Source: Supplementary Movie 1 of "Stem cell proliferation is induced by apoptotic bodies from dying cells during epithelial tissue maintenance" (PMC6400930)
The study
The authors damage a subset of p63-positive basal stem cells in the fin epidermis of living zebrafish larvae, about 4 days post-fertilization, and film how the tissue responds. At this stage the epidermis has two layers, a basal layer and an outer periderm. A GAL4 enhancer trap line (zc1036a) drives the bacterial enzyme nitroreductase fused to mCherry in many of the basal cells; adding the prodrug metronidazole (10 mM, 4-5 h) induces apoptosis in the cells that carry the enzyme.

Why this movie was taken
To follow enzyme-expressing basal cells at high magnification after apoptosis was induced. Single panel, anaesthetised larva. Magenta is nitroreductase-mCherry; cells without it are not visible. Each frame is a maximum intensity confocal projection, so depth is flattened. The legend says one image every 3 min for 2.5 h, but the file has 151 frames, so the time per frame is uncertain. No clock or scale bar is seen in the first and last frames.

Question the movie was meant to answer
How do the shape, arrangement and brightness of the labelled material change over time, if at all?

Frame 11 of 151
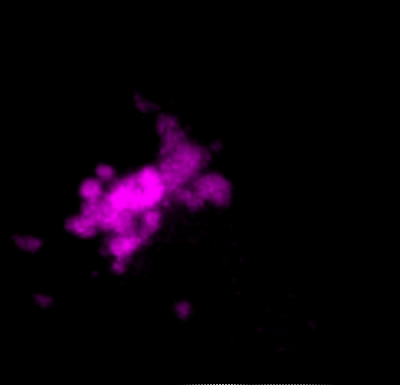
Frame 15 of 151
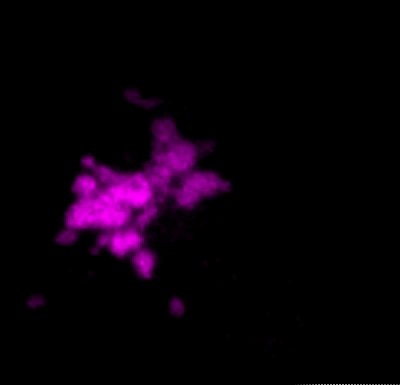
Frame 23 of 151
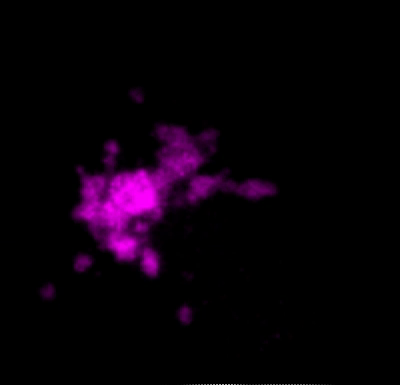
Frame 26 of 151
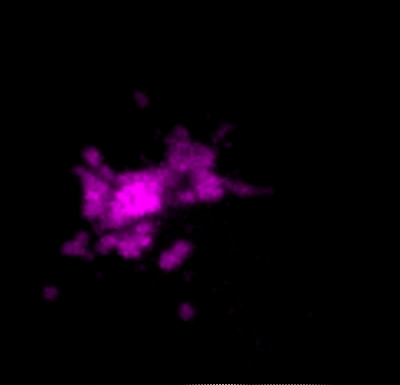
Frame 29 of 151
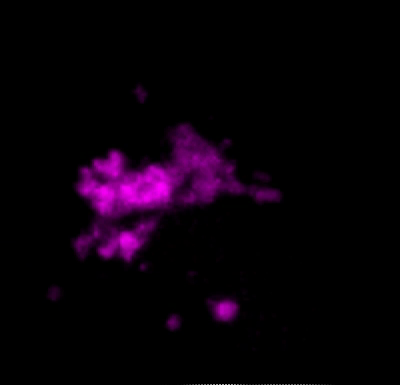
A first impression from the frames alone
Debris makes repeated out-and-back trips of similar duration on the same side of the cell. Seen: a body is away from the mass at frame 13, against it at 15, away at 18, against it at 22 and free again at 26, then goes far at 29. Later the outer lobe piece is against its partner at 46-48, away at 52, back at 56, away at 58 and back at 61-65. Each round trip takes only a few frames, while other outlying fragments hardly move. Inference: similar cycle lengths in two episodes suggest one recurring motor, such as a protrusion cycle of an unlabelled neighbour or a patrolling phagocyte. Elastic strands explain returns but not repeated departures. Known from notes: epithelial arms can push apoptotic targets in zebrafish embryos. Identity of the body across frames 11-26 is probable, not certain, and the true frame interval is unknown.

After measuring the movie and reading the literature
Dying-cell fragments jump out and back, irregularly
In one movie of one dying group of fish skin cells, two of three moving fragments appeared to leave and come back more than once, but with no regular timing, on both sides, and with no visible cause.

The first reader proposed that debris on one side of a dying fin basal cell cycles out and back at a common tempo, moved by one motor. Excursions are real. Common tempo, one-sidedness and a single motor are not supported.

The evidence is one cluster in one movie. Of three moving objects I followed, two appeared to make more than one round trip: the lower body three, a left fragment two, the outer lobe piece one. They were picked because they moved, and two small reference fragments stayed nearly still. None of the other three movies shows a repeat; two are too slow to test it.

Several results went against the claim. Contact lasts 3, 1 and 4 frames, and autocorrelation does not exceed surrogates (p = 0.17 and 0.23), though the series are short and I ran no planted-rhythm control. The second episode is one clear trip at frames 50-53. The left fragment swings as widely as the lower body (SD 18.5 against 19 px), though its identity rests on continuity across large steps and it touches the image edge at frame 10. The lower body's first trip starts about 49 px right of the lobe it returns to.

In support, the lower body is away at 13-14, touching at 15-17, away at 18-19, merged at 20, away at 21, touching at 22-25 and leaves from 26. Its free brightness is steady, and signal near the lobe is equal when it is merged and free (2250 and 2246 units at frames 20 and 21). Steps reach 60 px, about 8 um by the Fig 2d bar, against jitter of at most 9.5 px.

Cause is untested. I lean, at about 35%, to the dying cell's own thin processes, because the paper reports filopodia that carry bodies and retract and Movie 4 shows a strand tip going out and back once. But no labelled strand joins the body at far positions, and the same measure detects visible strands in 13 of 15 control frames. Dim filopodia remain possible. Neighbour pushing, known from zebrafish embryos, passive shifting, macrophages and identity errors stay open.

The nearest paper is the source. Fig 2e and 2f happen to show a contact and an away position, and Fig 5a-c a body before and after leaving; I found no account of returns. What remains new is small: apparent repeated return before final release. Filming in 3D with neighbour-membrane and macrophage labels would decide. The interval is uncertain: 151 frames in 2.5 h implies 1 min, the legend says 3 min.

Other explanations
1) Unlabelled basal neighbours pushing or pulling (epithelial arms, failed engulfment), about 25%. For: arms push apoptotic targets in zebrafish embryos; neighbours engulf bodies here; no labelled strand is seen. Against: no neighbour label; returns to the lobe need pulling or pushes from opposite sides.
2) Passive shifting of loose bodies between the layers, about 17%. For: jitter exists; corpses are trapped between layers. Against: nearby small fragments barely move while the body moves 60 px.
3) Macrophage handling, about 13%. For: more macrophages after damage; the far body is gone between f88 and 89 and the outer piece between f91 and 92. Against: authors report no significant recruitment to areas with only bodies; both sides move.
4) Mistaken identity as the whole account, about 10%. For: contact frames unresolved, start position of trip 1, large left-fragment steps. Against: stable free-body intensity and window signal; the two pieces of episode 2 stay paired.
Left-right coupling: Spearman -0.42, p = 0.13, n = 14 autocorrelated points; inconclusive.

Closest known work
Nearest: PMC6400930 (source, opened by passages). Same movie, body production, filopodia that retract and release bodies; it does not, in what I read, describe a body returning. What is left as new is only the repeated apparent returns in this one movie. PMC13522565 (opened by keyword): epithelial arms push and disperse apoptotic targets in zebrafish embryos; differs in stage and tissue, and passages read describe pushing, not returns. PMC4490561 (opened by keyword): beads sheared off apoptopodia of monocytes in vitro; no returns in passages read. The original epithelial-arm paper was searched for and not found.

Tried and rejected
Drift as the cause: rejected. Exact repeated frames: none, no zero-difference pair. Saturation: confined to the early bright mass. Periodicity: not detected, low power. One-sidedness: contradicted by the left fragment, identity by continuity. Labelled strand at far positions: not found, with a working control for visible strands but not for dim filopodia. Left-right coupling: inconclusive. A check mixes lobe peaks with the fragment, so I followed it by continuity, helped by the views in checks. Movie 4 peaks were not linked into tracks.

